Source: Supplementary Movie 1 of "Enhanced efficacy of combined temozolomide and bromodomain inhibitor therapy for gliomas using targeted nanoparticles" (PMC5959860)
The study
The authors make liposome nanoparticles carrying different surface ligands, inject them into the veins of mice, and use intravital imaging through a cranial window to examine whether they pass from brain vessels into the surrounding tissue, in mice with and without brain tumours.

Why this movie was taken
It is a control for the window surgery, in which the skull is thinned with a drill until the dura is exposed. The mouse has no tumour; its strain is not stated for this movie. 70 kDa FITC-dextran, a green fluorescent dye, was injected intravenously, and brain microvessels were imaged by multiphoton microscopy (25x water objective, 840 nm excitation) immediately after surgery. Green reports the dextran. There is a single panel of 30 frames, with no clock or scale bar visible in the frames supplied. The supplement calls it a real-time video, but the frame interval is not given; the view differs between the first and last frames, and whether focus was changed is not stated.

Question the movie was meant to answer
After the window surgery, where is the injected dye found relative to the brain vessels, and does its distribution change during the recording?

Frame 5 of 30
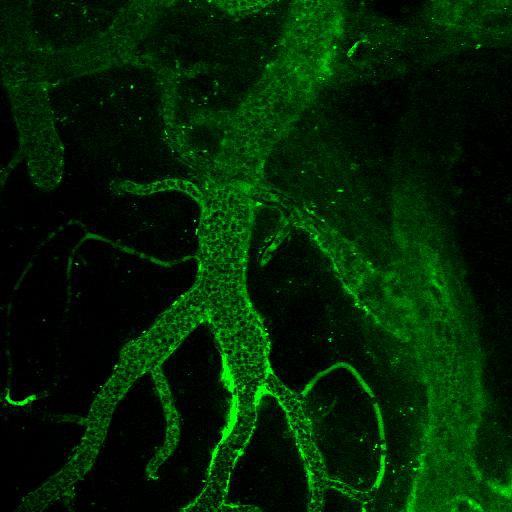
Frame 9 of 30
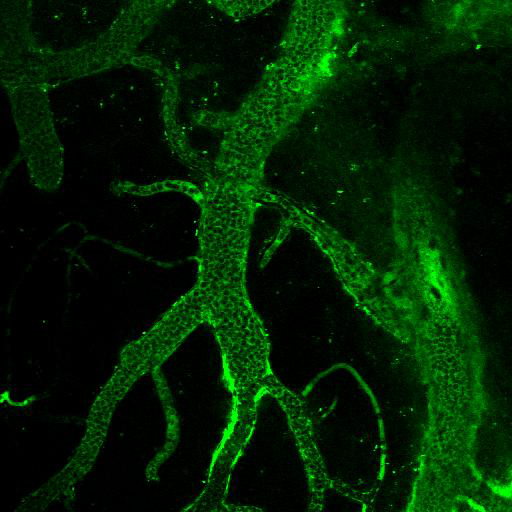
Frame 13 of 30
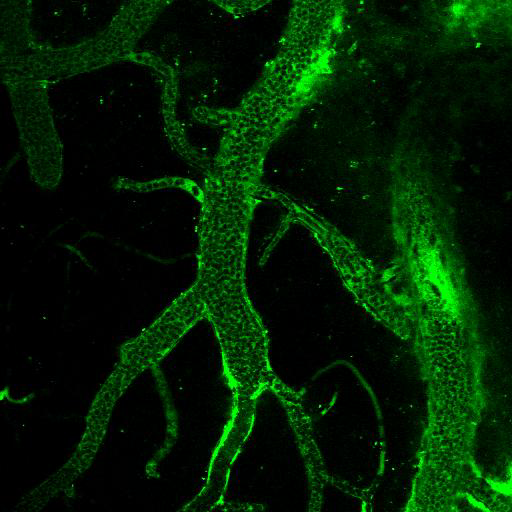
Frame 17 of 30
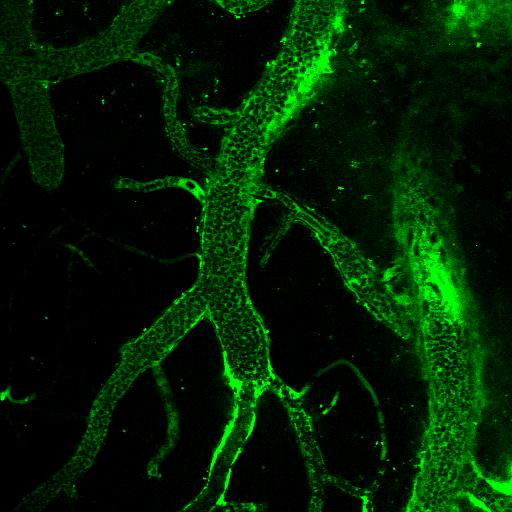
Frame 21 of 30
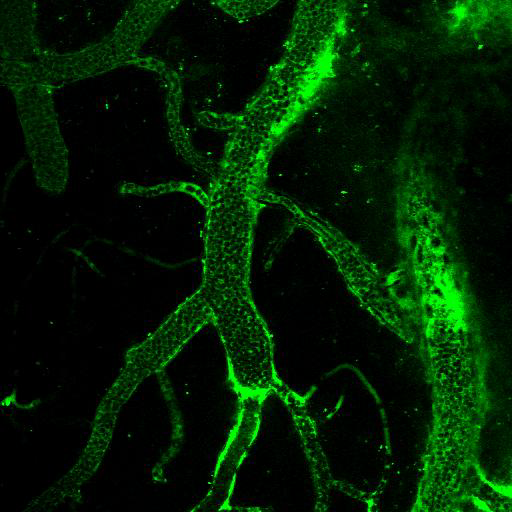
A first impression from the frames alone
Blood flow fails across most of the network during a recording meant as a barrier-integrity control. Seen: trunk red cells advance about three and a half cell spacings per frame near frame 7, about half by frame 21 and about a sixth by frame 30. The middle branch and lower trunk stop, and the loop stalls. Inference: several vessels slowing together suggests lost driving pressure (heart failure, deep anaesthesia), an upstream block, or pressure on the brain surface. Low pressure and little fresh plasma make absence of leakage a weaker test, because filtration also depends on pressure. The background does not mention this. The frame interval is unknown.

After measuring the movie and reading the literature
Blood nearly stops during a vessel leak control
In the one movie used to show that brain vessels do not leak after skull-window surgery, blood in the main vessel slows about 27-fold and most of the vessels that can be followed come nearly to rest, for a reason the movie cannot reveal.

The cause of what follows is untested: one movie, one animal, no pressure, breathing or timing record, and no second flow movie.

After the skull is thinned, dye-filled plasma outlines single red cells in the surface vessels, so flow can be read from the cell mosaic. In the main trunk that mosaic advances 27 px between frames 7 and 8, 12 px at frame 11, 8 px at 17, 3.7 px at 21 and 1.0 px at 29. Known shifts are recovered exactly and the match exceeds the null from frame 8 on. Of 13 segments that could be followed, 11 slow to near rest, ten by tracking and the loop by kymograph. The first reader's numbers hold.

Two segments do not stop. The upper-left stub slows about fivefold by frame 11, then keeps about 3 px per frame to the end. The wide right vessel creeps one way, halts near frames 17-20 and reverses. So 'fails across most of the network' is fair for this field, but the wide vessel should not be counted as simply failing.

The stub is a useful internal control. A shortened frame interval would slow every vessel by the same factor. Instead, over frames 12-29, the trunk falls 11-fold, the stub does not change and the wide vessel reverses. The later slowing is therefore real. Focus drift is also inadequate, since trunk width stays 54-57 px.

I favour loss of driving pressure to this field, then uneven stasis: seven segments slow together in frames 5-11. Against a purely systemic cause, branches stop before the trunk, the stub levels off, and the diagonal vessel moves most clearly at frames 11-15. Local plugging fits those points and remains a serious rival. Dye gathering beside packed cells and at a branch neck fits near-still blood under either.

The paper describes dye 'coursing through microvessels without evidence of leakage' and gives no flow measurement in the text, Figs. 1-2 or supplement I examined. I too see no late rise of dye outside vessels. That low flow weakens the leak test is inference, not measured, and nothing here shows a leak.

Flow loss after head injury and through imaging windows is known. What is left as new is only near-arrest inside this control: a caution about one supporting movie.

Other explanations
1. Local plugging or thrombosis (surgical trauma or laser/dye injury) backing up into the trunk: about 30% as main cause, and plausible for the later phase. For: branches and lower trunk stop before the trunk, a dye cap forms at the middle-branch neck, the upper-left stub keeps moving. Against: seven segments, including upper-left vessels not obviously in this tree, slow together in frames 5-11. No clot marker was imaged, so untested directly.
2. Changing frame interval or aliasing: about 3%. Frames 12-29 exclude it as the main cause, because in the same frames one vessel holds its displacement, one falls 11-fold and one reverses. It could still contribute in frames 7-11.
3. Focus drift to slow near-wall layers: about 5%. Haze or focus does change in frames 1-10 (median 31 to 15), but trunk width stays 54-57 px.
4. A z-stack rather than time: about 1%; the mosaic translates coherently while static structures correlate about 0.9-0.99.
5. Objective cooling: PMC6707784 reports about a one-third fall in capillary velocity, too small.
6. Dextran-induced red-cell aggregation: dose not found; untested; may add to packing.

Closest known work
Nearest: PMC7077429 (opened, passages): mild head injury lowers red-cell velocity in arterioles, capillaries and venules seen through a thinned-skull window, with transient capillary microthrombi. Same: flow loss after mechanical insult. Differs: vessels narrow, it lasts hours and recovers; here trunk width is constant and flow falls to near rest within one recording.
PMC6707784 (opened, passages): a cool water objective lowers capillary velocity about 33% in awake mice; also lowers flow through thinned skull. Same: imaging itself alters flow. Differs: modest and reversible.
PMC4245213 (opened, passages): open-skull windows are more likely to alter basal flow and so confuse interpretation; no progressive stasis in the passages read.
PMC9036111 (opened, passages): warns of vessel and barrier injury in craniotomy; no flow arrest in the passages read.
PMC9191662 (opened, passages): awake cortical capillary medians about 0.5-1.4 mm/s, pulsatile in all vessels examined.
PMC11017501, PMC8929553: titles/openings only.
LEFT AS NEW: only that this published leak-control movie contains near-arrest of flow.

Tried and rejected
My first draft said the middle branch was already motionless; lumen-only tracking shows its upper part moving about 6 px/frame at frame 7 and stopping by about 13, while its lower part shows no clear shift, so that correction is withdrawn. Cell stretch as an independent speed gauge: y/x ratio wanders 0.82-1.22 and does not follow speed. Trunk tracking in frames 1-6: near the null, no speed claimed. Upper part of left branch: diagonal walls cause false matches, lower part used. The topmost upper-left vessel could not be tracked and is not in the 13. Row jitter for pulse or breathing: almost none, but no live positive control, so it does not show the animal was dead. Leak check: patches outside vessels fall from 7-49 to 0-4 grey levels with no late rise beyond about 1 level; early haze hides the start. Searches for red-cell behaviour after circulatory arrest found nothing close.

